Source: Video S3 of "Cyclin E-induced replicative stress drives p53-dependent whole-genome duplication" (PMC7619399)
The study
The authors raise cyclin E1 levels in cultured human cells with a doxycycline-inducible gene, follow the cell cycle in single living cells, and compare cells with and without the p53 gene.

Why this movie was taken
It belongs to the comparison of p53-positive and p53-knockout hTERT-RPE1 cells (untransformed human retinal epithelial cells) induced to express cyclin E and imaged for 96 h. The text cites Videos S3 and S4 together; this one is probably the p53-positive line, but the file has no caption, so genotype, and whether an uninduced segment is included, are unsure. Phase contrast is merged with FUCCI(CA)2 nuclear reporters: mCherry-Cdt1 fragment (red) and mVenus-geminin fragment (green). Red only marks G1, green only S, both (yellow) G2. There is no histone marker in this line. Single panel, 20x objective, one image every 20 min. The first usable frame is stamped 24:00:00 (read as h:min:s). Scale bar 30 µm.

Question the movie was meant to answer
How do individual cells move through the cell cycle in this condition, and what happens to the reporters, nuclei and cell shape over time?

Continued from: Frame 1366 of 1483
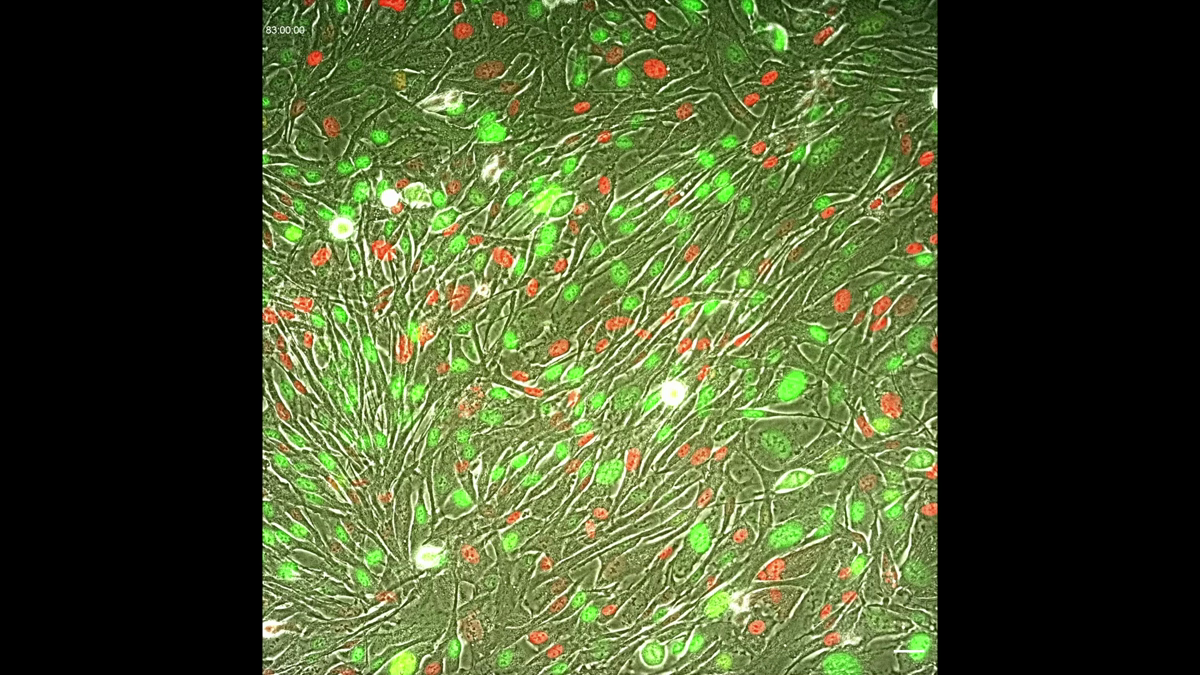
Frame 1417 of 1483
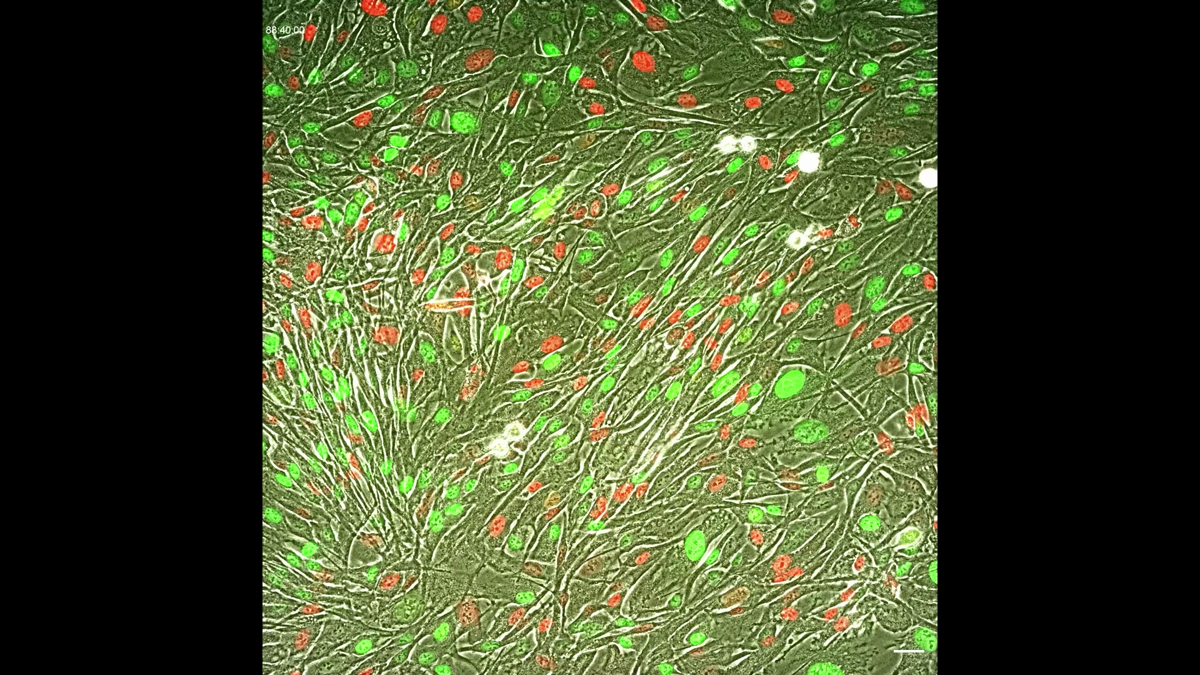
An induced cell now appears to go from G2 exit into another S phase without dividing. The very large mixed nucleus near the lower-left edge loses geminin over about 2 h, then its Cdt1 fades, and weak, speckled geminin remains at the end. No rounding is visible. This order fits APC/C-Cdh1 relicensing origins, then cyclin E-CDK2 probably firing them, with CRL4-Cdt2 destroying Cdt1. A large lower-right mixed nucleus loses nearly all its geminin more slowly, over about 5 h, and keeps Cdt1, also unrounded, as in G2 exit. The very large nucleus near the top left stays single and its Cdt1 keeps rising, so arrest remains likely there.

Mitotic fates still differ. A rounded upper-left cell becomes a geminin-poor doublet within 2 h, whereas its compact neighbour collapses into a granular mass, favouring death. One cell at the right edge stays rounded for all 5.7 h, stalled or dead, while new doublets appear elsewhere.

The slipped upper cluster remains mixed, with distinct lobes and no rounding, so this fragmented cell is probably held in G2.

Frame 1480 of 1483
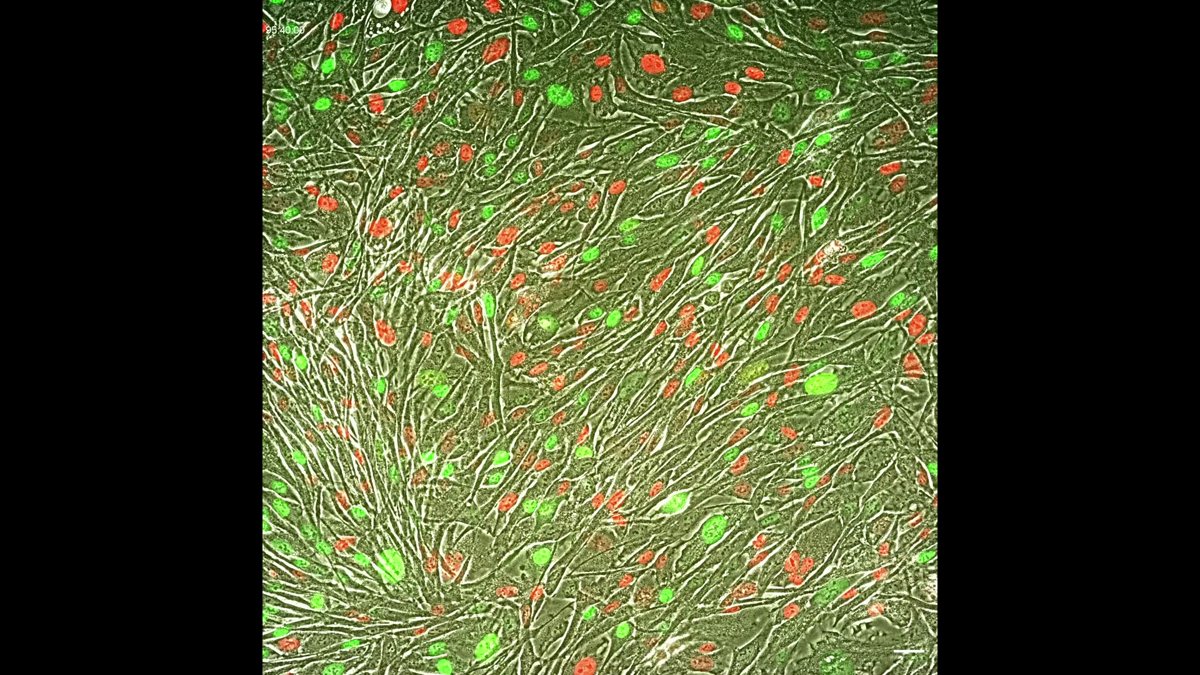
Excess cyclin E now appears to drive a full S phase in an undivided cell. The very large lower-left nucleus, last seen leaving G2 with weak, speckled geminin, brightens steadily over 7 h into an intense geminin nucleus about three times the usual area and never visibly rounds. This strengthens the case for whole-genome doubling, although DNA content is unmeasured.

G2 exit also continues, even in a fragmented cell. The slipped upper cluster loses its geminin within about 3 h while its lobes keep Cdt1 and never round, so APC/C-Cdh1 probably switches on across the shared cytoplasm. One large nucleus at right gains Cdt1, then its geminin fades, remaining single and mixed at the end. Its even larger neighbour keeps geminin and slowly gains Cdt1, fitting prolonged G2. The lower-right nucleus that had cleared geminin stays Cdt1-only. Large Cdt1 nuclei at the top and the lower-right fragmented cluster persist, favouring p53-p21 arrest.

A long-rounded upper-right cell disintegrates after almost 6 h, indicating death. Another rounds and gives way to small Cdt1 nuclei within about 80 minutes, so normal division survives. Overall, Cdt1 nuclei become commoner than geminin nuclei, through new G1 daughters, arrest and probably crowding.

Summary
RPE1 cells cycle by alternating CDK activity with APC/C-driven destruction. Geminin rises from S phase and is cleared at mitosis; Cdt1 accumulates in G1, falls in S and can return in G2. The first segment (24 to 96 h), titled "RPE1 WT", is the uninduced baseline: cells repeatedly pass through S/G2 and divide, rounding for less than about an hour, and nuclei increase about eightfold. By about 86 h they form a sheet of small, mostly Cdt1-positive nuclei, with a few G2 exits.

Doxycycline-treated wild-type cells start at 24 h with about 85% geminin nuclei, against about half in the control, fitting early S entry or slow S phase. Nuclei carrying both reporters rise to about 25% by 31 h (control at most about 4%), then decline. Many large mixed nuclei lose geminin undivided. At least 17 cells stay rounded for 3 h or more, then many form fragmented nuclei or apparently die. Some undivided cells regain geminin, probably duplicating their genomes again; others stay Cdt1-positive. Normal divisions continue, but nuclei increase only about fourfold. Replication stress acting through p53-p21 probably explains the G2 exits, while cyclin E-CDK2 probably drives S re-entry.

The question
The movie answers this partly. Induced cells follow several routes:

- normal division, shown by rounding and small Cdt1 daughters (frames 1228 to 1258)
- G2 exit without division, with geminin lost from large single nuclei within about 2 to 5 h (1141 to 1228, 1330 to 1366)
- S re-entry after that exit (835 to 1006; clearest in 1366 to 1480)
- prolonged rounding, then fragmented nuclei (1006 to 1141) or death (1141 to 1228, 1417 to 1480)

Strong Cdt1 does not prove arrest: one large Cdt1 nucleus entered S and divided normally (835 to 1006). Title cards support the wild-type, uninduced and induced identities. DNA content, p53-p21 activity and cyclin E level are not shown. Short mitoses could be missed, counts are automated and approximate, there is one field per condition, and no p53-knockout cells appear here.

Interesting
1. Fragmented nuclei can switch reporters together. One cluster's lobes lose Cdt1, then gain geminin, within about 3 h of flattening (1030 to 1090), so shared cytoplasmic CDK activity may coordinate S entry. Another cluster goes through S, a mixed G2-like state and geminin loss without rounding (1141 to 1453). The switches are fairly certain, replication itself is not. Test with EdU, PCNA and lamin markers.

2. Slipped cells diverge. The upper cluster regains geminin (1141 to 1258), while the lower clusters keep Cdt1. Unequal p21, cyclin E or damage could decide this. The divergence is clear but rests on few cells. Test with live p21 and CDK2 sensors, and with p21 deletion. Geminin outside the upper cluster around 1300 could instead be leakage from fragile envelopes; a nuclear-import reporter would check this.

3. Two large uninduced Cdt1 nuclei gain geminin for about 8 h, never lose Cdt1, and return to Cdt1-only (394 to 475). An induced cell also regains geminin while keeping Cdt1 (940 to 1006). APC/C activity may slacken and recover without replication starting. The traces are clear, the cause is not. Test with APC/C and CDK2 sensors plus PCNA.

4. Uninduced neighbours often traverse S/G2 and mitosis together (583 to 739). Shared lineage may set their timing, or local density may. I am moderately confident of the clustering, not its cause. Test with lineage tracking and spatial statistics, then replate mixed, differently tagged lineages at controlled densities.

